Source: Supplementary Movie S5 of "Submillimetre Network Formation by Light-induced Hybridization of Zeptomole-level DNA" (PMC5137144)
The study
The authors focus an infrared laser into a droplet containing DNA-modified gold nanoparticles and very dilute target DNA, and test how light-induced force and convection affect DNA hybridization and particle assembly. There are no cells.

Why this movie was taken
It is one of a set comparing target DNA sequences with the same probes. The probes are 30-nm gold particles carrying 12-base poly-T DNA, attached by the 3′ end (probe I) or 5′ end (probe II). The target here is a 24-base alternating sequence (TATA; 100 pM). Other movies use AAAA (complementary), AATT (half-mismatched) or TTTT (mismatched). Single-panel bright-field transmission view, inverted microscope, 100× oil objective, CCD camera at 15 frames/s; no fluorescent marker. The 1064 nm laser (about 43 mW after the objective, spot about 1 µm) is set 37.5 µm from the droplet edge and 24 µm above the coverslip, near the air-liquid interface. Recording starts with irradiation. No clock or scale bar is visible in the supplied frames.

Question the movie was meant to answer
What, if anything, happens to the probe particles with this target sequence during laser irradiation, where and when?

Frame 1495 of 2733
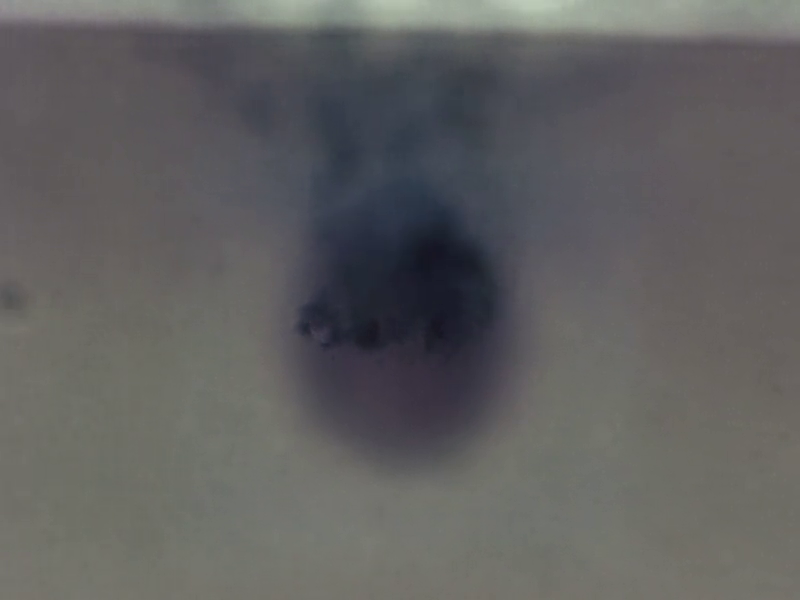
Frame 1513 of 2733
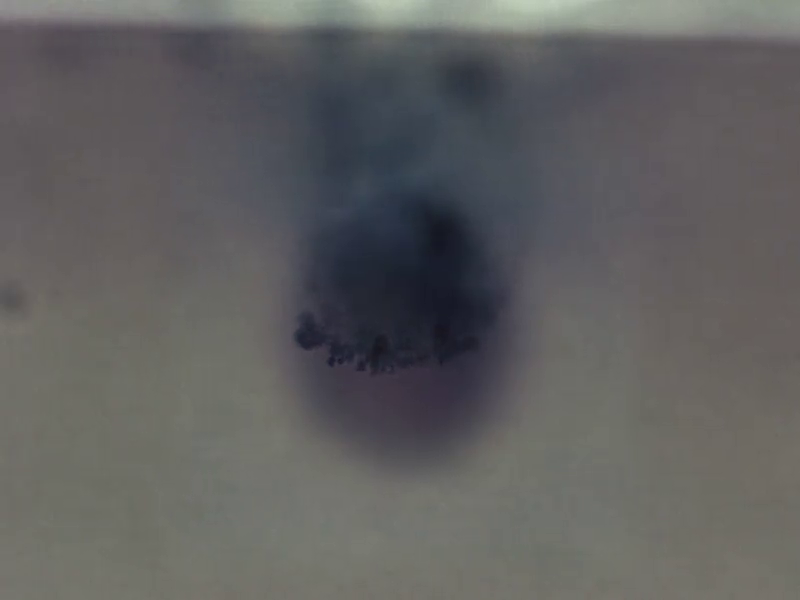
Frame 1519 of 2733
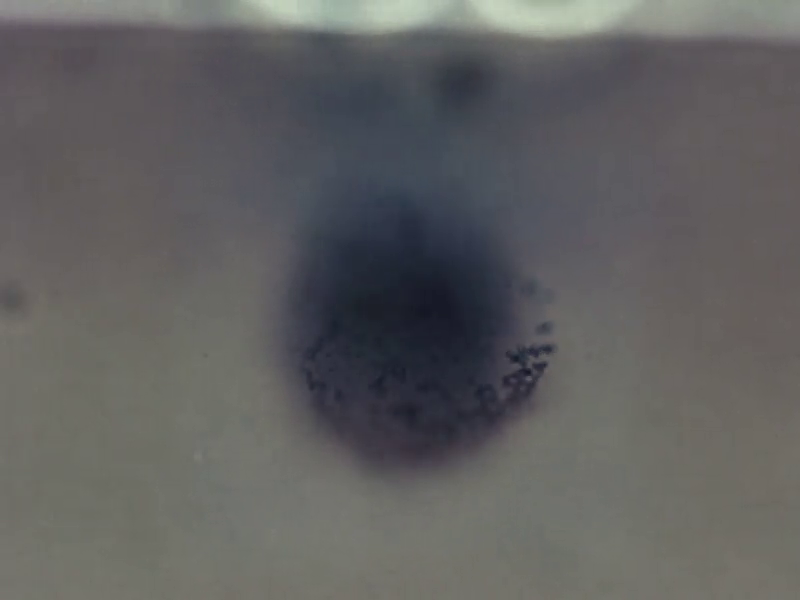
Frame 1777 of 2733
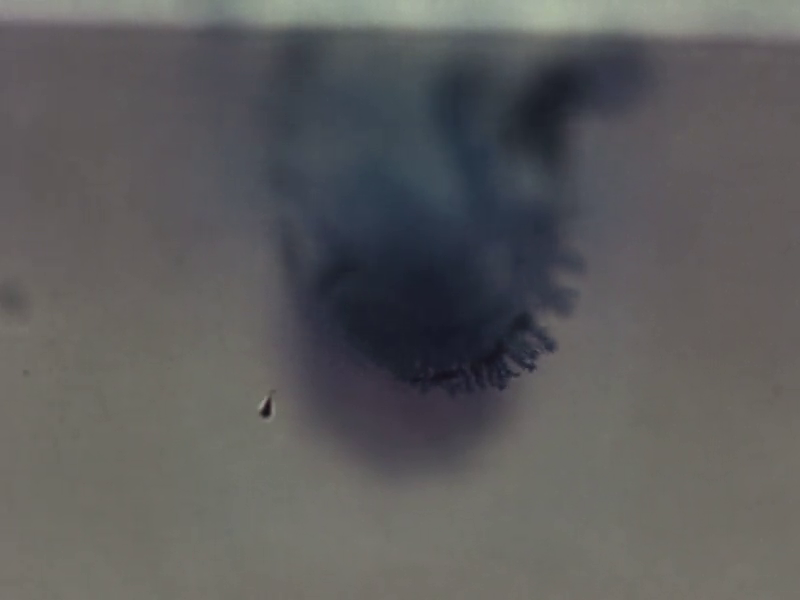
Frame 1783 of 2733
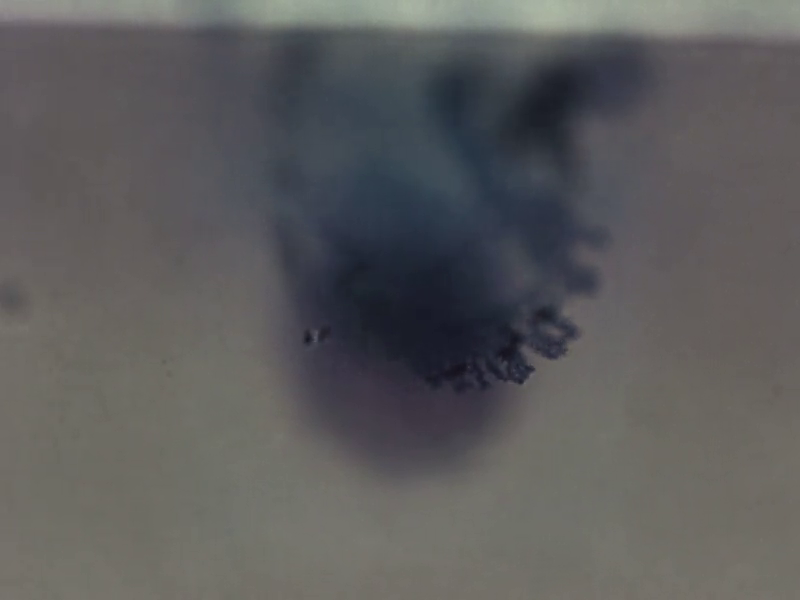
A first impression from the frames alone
The 'suspended' halo keeps a fixed footprint for about 100 s and outlives the probable end of irradiation, so it is probably bound or deposited gold. Seen: the halo's inward border is almost in the same place at about 83, 94, 101 and 182 s, while the surface layer above it is torn, folded and rebuilt. For nearly 30 s after the probable laser-off it neither spreads nor drifts. Known: a free 30-nm sphere in water diffuses at roughly 15 µm²/s (Stokes-Einstein), so about 28 s without inflow should spread it by tens of micrometres. Inference: the halo is not loose probe held in convection, as my notes assumed. It may be a gel, or a deposit on or near the coverslip about 24 µm below the laser plane, with defocus giving its smooth edge. The system would then have two layers: an immobile lower deposit that stops widening at about 83 s, and a mobile interfacial layer. Only the lower one persists.

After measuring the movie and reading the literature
Laser-gathered gold blob stays put after shutdown
In three of four droplets filmed, a smooth patch of clustered gold around the laser spot kept its place after the laser went off while the gold sheet above it moved away and broke up, so the patch is held together or held in place and is not a cloud of loose particles; whether it is stuck to the glass was not tested.

Not tested: whether the patch touches the glass. No movie changes focus, so depth is inferred. What is seen is an immobile patch of clustered gold in 3 of 4 movies, one droplet per sequence; the fourth does not pass.

In the TATA movie a smooth purple-grey patch appears around the focus when assembly runs away (about 65 s). It is still widening at 83 s and settles at about 94 s, later than the first reader said. A sharp interfacial sheet then grows over it and hides its border. The laser goes off at about 153 s, shown by an abrupt change and by Methods. Within 2 s the sheet edge slides back, and the patch shows the same border to about 1-1.5 µm for the remaining 26 s.

Comparing 2501 with 2731, the lobe shifts by at most about 0.3 µm. The fitted blur is 4 px after 0.3 s and 4 px after 23 s, so it does not grow; free 30-nm particles would give about 150 px in 15 s. A speck beside it drifts 10 µm in 12.7 s. The lobe's red/green absorbance ratio is about 0.8-0.9, against about 0.4 for unassembled probe. Loose probe held by convection is excluded for practical purposes.

It repeats in AAAA and AATT: borders before the sheet and after laser-off agree within a few pixels. Four measurements weaken the claim. The TATA lobe moves 1.4 µm between frames 1501 and 2731. It loses 11% of its absorbance in 22 s and reddens slightly, so some material may leave, or overlying haze clears. Fitted blur rises from 2 to 4 px in AAAA and AATT. In the mismatched TTTT movie a faint patch remains, but overlapped, and its blur rises from 4 to 10 px.

The patch is probably below the interface, because the sheet is sharp where the patch is smooth and the two move independently. A deposit on the coverslip is likeliest (about 55%); a gel not touching glass is next (28%). Fig. S3 shows no dark deposit on glass after 3 h without laser, so passive settling alone does not make it.

The paper shows the patch unlabelled in Figs 3a and S1 and implies a core remains; it does not separate the two structures or show the post-laser phase. Laser-driven fixing of plasmonic particles to glass is known (PMC12608513). What is left as new is the separation of a fixed body from a mobile sheet in this system: a new case of a known kind, of modest interest.

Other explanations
1. Loose probe held by convection (the reader's original assumption): against, place kept about 26 s after laser-off, blur not growing in S5, colour of coupled gold, specks nearby move. 3%.
2. Separate suspended micrometre aggregates: D bound implies units of about 9 µm or more (Stokes-Einstein); no grains seen, fine-detail variation equals background (0.50 vs 0.49). For: the 11% thinning. 5%.
3. Suspended or floating gel, not on glass: not excluded; must resist the roughly 1 µm/s drift beside it. 28%.
4. Body attached to the interface: against, the sheet at the same place moves and blurs while the halo does not. For: the paper places assembly there. 7%.
5. Optical shadow, dust or display artefact: against, absent before assembly, grows with it, three droplets; the left-edge dust spot is distinct. 2%.
6. Laser not switched off: against, Methods and the abrupt change in S3-S5.

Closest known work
Nearest, opened in passages: PMC12608513: bubble-free laser printing; Marangoni flow brings plasmonic particles to the irradiated glass, where van der Waals forces fix them. Same: laser-heated colloid leaves an immobile patch with no absorbing substrate. Differs: silver, 532 nm focused on the glass, no DNA.
PMC5137144 (source, opened): same movies, implies a remaining core. 
PMC5353694 (passages): continuous-wave infrared on a gold colloid droplet on glass; product is nanowires after long exposure.
PMC9464242 (passages): gold assembly in and outside the focus; glass ozone-cleaned to avoid gold adhesion.
PMC11510549 (listing only, not opened): bubble printing.
Left as new: in a DNA-gold droplet, the fixed smooth body and the mobile interfacial sheet are separate, and the sheet moves off while the body stays (3 of 4 movies). Searches covered titles and abstracts of open papers only.

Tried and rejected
Half-maximum edges mislead while the sheet covers the lobe, so fixed-OD borders, contours, correlation and blur fits were added. Circle fits rejected in S4 (contaminated by a neighbouring blob). A check returned no output; repeated as a check. My earlier wording that the 4-px blur is 'at the floor' was wrong against the synthetic zero; a check shows the same 4 px at 0.3 s in S5. The 83-s start was rejected for about 94 s. S6 was first counted as a weak repeat and is now counted as a failure. Depth could not be obtained.

